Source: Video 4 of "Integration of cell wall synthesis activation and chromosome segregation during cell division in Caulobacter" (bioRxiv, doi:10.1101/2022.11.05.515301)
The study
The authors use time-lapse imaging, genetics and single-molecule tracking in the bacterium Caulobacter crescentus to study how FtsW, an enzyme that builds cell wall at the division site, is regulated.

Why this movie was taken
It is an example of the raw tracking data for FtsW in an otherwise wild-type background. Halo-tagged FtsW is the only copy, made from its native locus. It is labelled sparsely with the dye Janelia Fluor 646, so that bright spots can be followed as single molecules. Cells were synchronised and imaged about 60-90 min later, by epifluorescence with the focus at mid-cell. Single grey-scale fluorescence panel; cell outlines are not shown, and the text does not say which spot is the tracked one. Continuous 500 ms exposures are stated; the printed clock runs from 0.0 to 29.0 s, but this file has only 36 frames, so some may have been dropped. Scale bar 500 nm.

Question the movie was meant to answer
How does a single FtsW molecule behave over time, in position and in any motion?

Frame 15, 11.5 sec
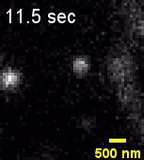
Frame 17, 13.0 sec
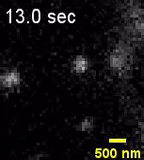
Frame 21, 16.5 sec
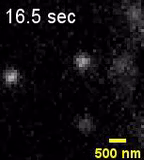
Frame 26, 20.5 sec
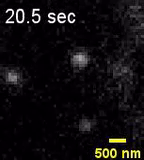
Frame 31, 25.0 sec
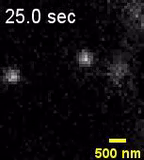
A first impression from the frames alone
Right-hand FtsW core is lost, wanders along the haze band and condenses again close to its first site. Seen: the core present at 2.5-4.0 s and the bright core at 27.5-28.0 s lie roughly 150 nm apart by eye, although between them the brightest part of the haze lay about half a micrometre away (12.5-14 s). From about 23 s the haze maximum moves toward the early site while becoming progressively tighter. The notes follow each local change but do not compare the first and last sites. Inference: one FtsW may leave a preferred site, explore the membrane of its cell and be recaptured there; a return to a specific site would point to a lasting binding zone such as the division ring. Successive molecules binding the same place would also reveal such a zone. Refocusing or dye recovery remains possible.

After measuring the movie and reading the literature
Blurred FtsW signal sharpens near an earlier spot
In one cell beside the tracked one, blurred FtsW light gathers once into a sharp spot about 0.15 micrometres from an earlier sharp spot, but light worth one or two molecules is lost in between, so a second molecule binding in the same region is at least as likely as one molecule coming home.

FtsW is a membrane enzyme. When bound it appears as a sharp spot in a half-second exposure; when mobile it smears into a haze along the cell. The first reader saw a sharp spot in the right-hand haze disappear, the haze wander, and a sharp spot form again near the first place.

Three tests that the interpretation needs could not be run: following one molecule's identity, marking the division ring, and repeating the event. There is one event, and neither of the two other tracking movies shows one (0 of 2), though both were chosen for bound molecules.

What is seen is right. Gaussian fits put the early core (2.5-4.0 s) and the late core (27.5-28.0 s) 139 nm apart, while the haze maximum at 12.5-14 s lay roughly 0.6-0.75 micrometre away. From 23 s it returns and tightens to the width of a bound spot. Brightfield of this field shows that the signal is at the edge of a right-hand neighbour of the tracked cell, cut off by the frame.

The late sharpening is probably immobilisation. The other two spots keep their widths, so the focus did not change. The late core is worth one dye, yet total light on the right rises by only 1.9k as it forms; pasting a real single molecule into the same frames raises the same measure by 28.8k. Light already present was gathered, unless a loss elsewhere hid a new dye. Binding itself is inferred. Against it, the dim blob moves too slowly for one freely diffusing molecule, so several molecules or out-of-plane motion remain possible.

That one molecule left and came home is less likely. Early light in the band is several dyes' worth, and 1.5-2 dye units disappear at 12.5-14 s, when the blob is farthest away. The left spot loses about one dye in the same interval, the middle one none. Identity cannot be carried across that loss.

A special site is not shown. The late core shifts about 140 nm along the cell within 2.5 s, and faint compact spots occur elsewhere. Chance estimates of so close a return disagree: 26%, 11%, 6-10% and 0.8%, the last ignoring correlated steps.

The paper traces only the middle molecule here (Fig. S2B); its pooled tracking figures plot speeds, move times and stationary lifetimes. In pneumococcus, FtsW's partner enzyme is described both diffusing around cells and attaching to rings. B. subtilis PBP2B switches between immobile, processive and diffusive states. What remains new is a single apparent capture in one Caulobacter cell: an ordinary behaviour in a further species. Sparser labelling with a ring marker and whole cells would settle it.

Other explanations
1) The same molecule leaves, explores and is recaptured (~0.25). For: the peak path is continuous and total light is flat after 14 s. Against: early band light (80-100k) is several dyes' worth and 1.5-2 dye units vanish mid-excursion.
2) Both cores lie in a lasting binding zone such as the division ring (~0.4; untested). For: ~1.4 micrometres from the visible upper pole of the right cell, compatible with mid-cell. Against: no visible constriction, cell length unknown, and the late core moves ~140 nm along the cell. Chance: 11% for a uniform position over the visible cell, 26% over the range visited, 6-10% for sign-randomised walks. A demeaned walk gave 0.8% but treats correlated steps as independent. One event cannot decide.
3) Whole-field refocus or drift (<0.05 for the sharpening). Left and middle widths stable. Left-spot drift of ~2 px in y after 14 s could explain up to ~60 nm of the offset.
4) One slow molecule moving in and out of plane, for example around the ring (~0.2). For: the blob is slow, only slightly broad, and fainter than one dye. Against: the excursion is along the cell's long axis and the haze spans over a micrometre.
5) Dye recovery (<0.1). Against: total light rose 1.9k, not ~27k. A simultaneous loss elsewhere could mask it.
6) Transfer from the middle spot, which vanishes at 26.5-27.5 s. Rejected: another cell, and the right core is already at amplitude 121 while the middle is still 118.

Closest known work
Nearest opened: PMC6386697, S. pneumoniae bPBP2x, with FtsW described as sharing its movement dynamics. Some molecules move rapidly and diffusively around the cell and are not analysed; others attach to mature septal rings and move directionally for 18-30 s or more. Same: diffuse and bound states of the same enzyme complex. Left as new: only one apparent immobilisation in Caulobacter, near an earlier bound site, in a single cell.
PMC10994842 (opened): B. subtilis PBP2B, immobile, processive and diffusive states with measured transitions; diffusive tracks are almost the only kind outside the septal ring. Differs: partner enzyme, Gram-positive, no return to a site in the passages read.
PMC7840769 (opened): E. coli FtsI model and tracking; the molecule stays in the membrane when it leaves FtsZ and diffuses or binds again. Differs: at the septum, not a half-micrometre excursion.
PMC9525312 and PMC10994846 (abstracts only): E. coli FtsN/FtsWI and S. aureus FtsW/PBP1 movement at the septum.
The journal version of the source and the E. coli FtsW two-track paper were not found by search.

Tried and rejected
Whole-field refocus (other spots' widths unchanged); drift (too small, not shared); a new dye switching on (positive control of a pasted real molecule raised the total by 28.8k, real rise 1.9k); handover from the middle spot (different cell, both present together); precise localisation in frames 15-17 (sigma 9-14 px). Chance tests of the return were tried and disagree (26%, 11%, 6-10%, 0.8%), so none is used as proof. Early haze is partly other cells: faint lower-left light in frames 1-3 lies over the middle cell's limb.

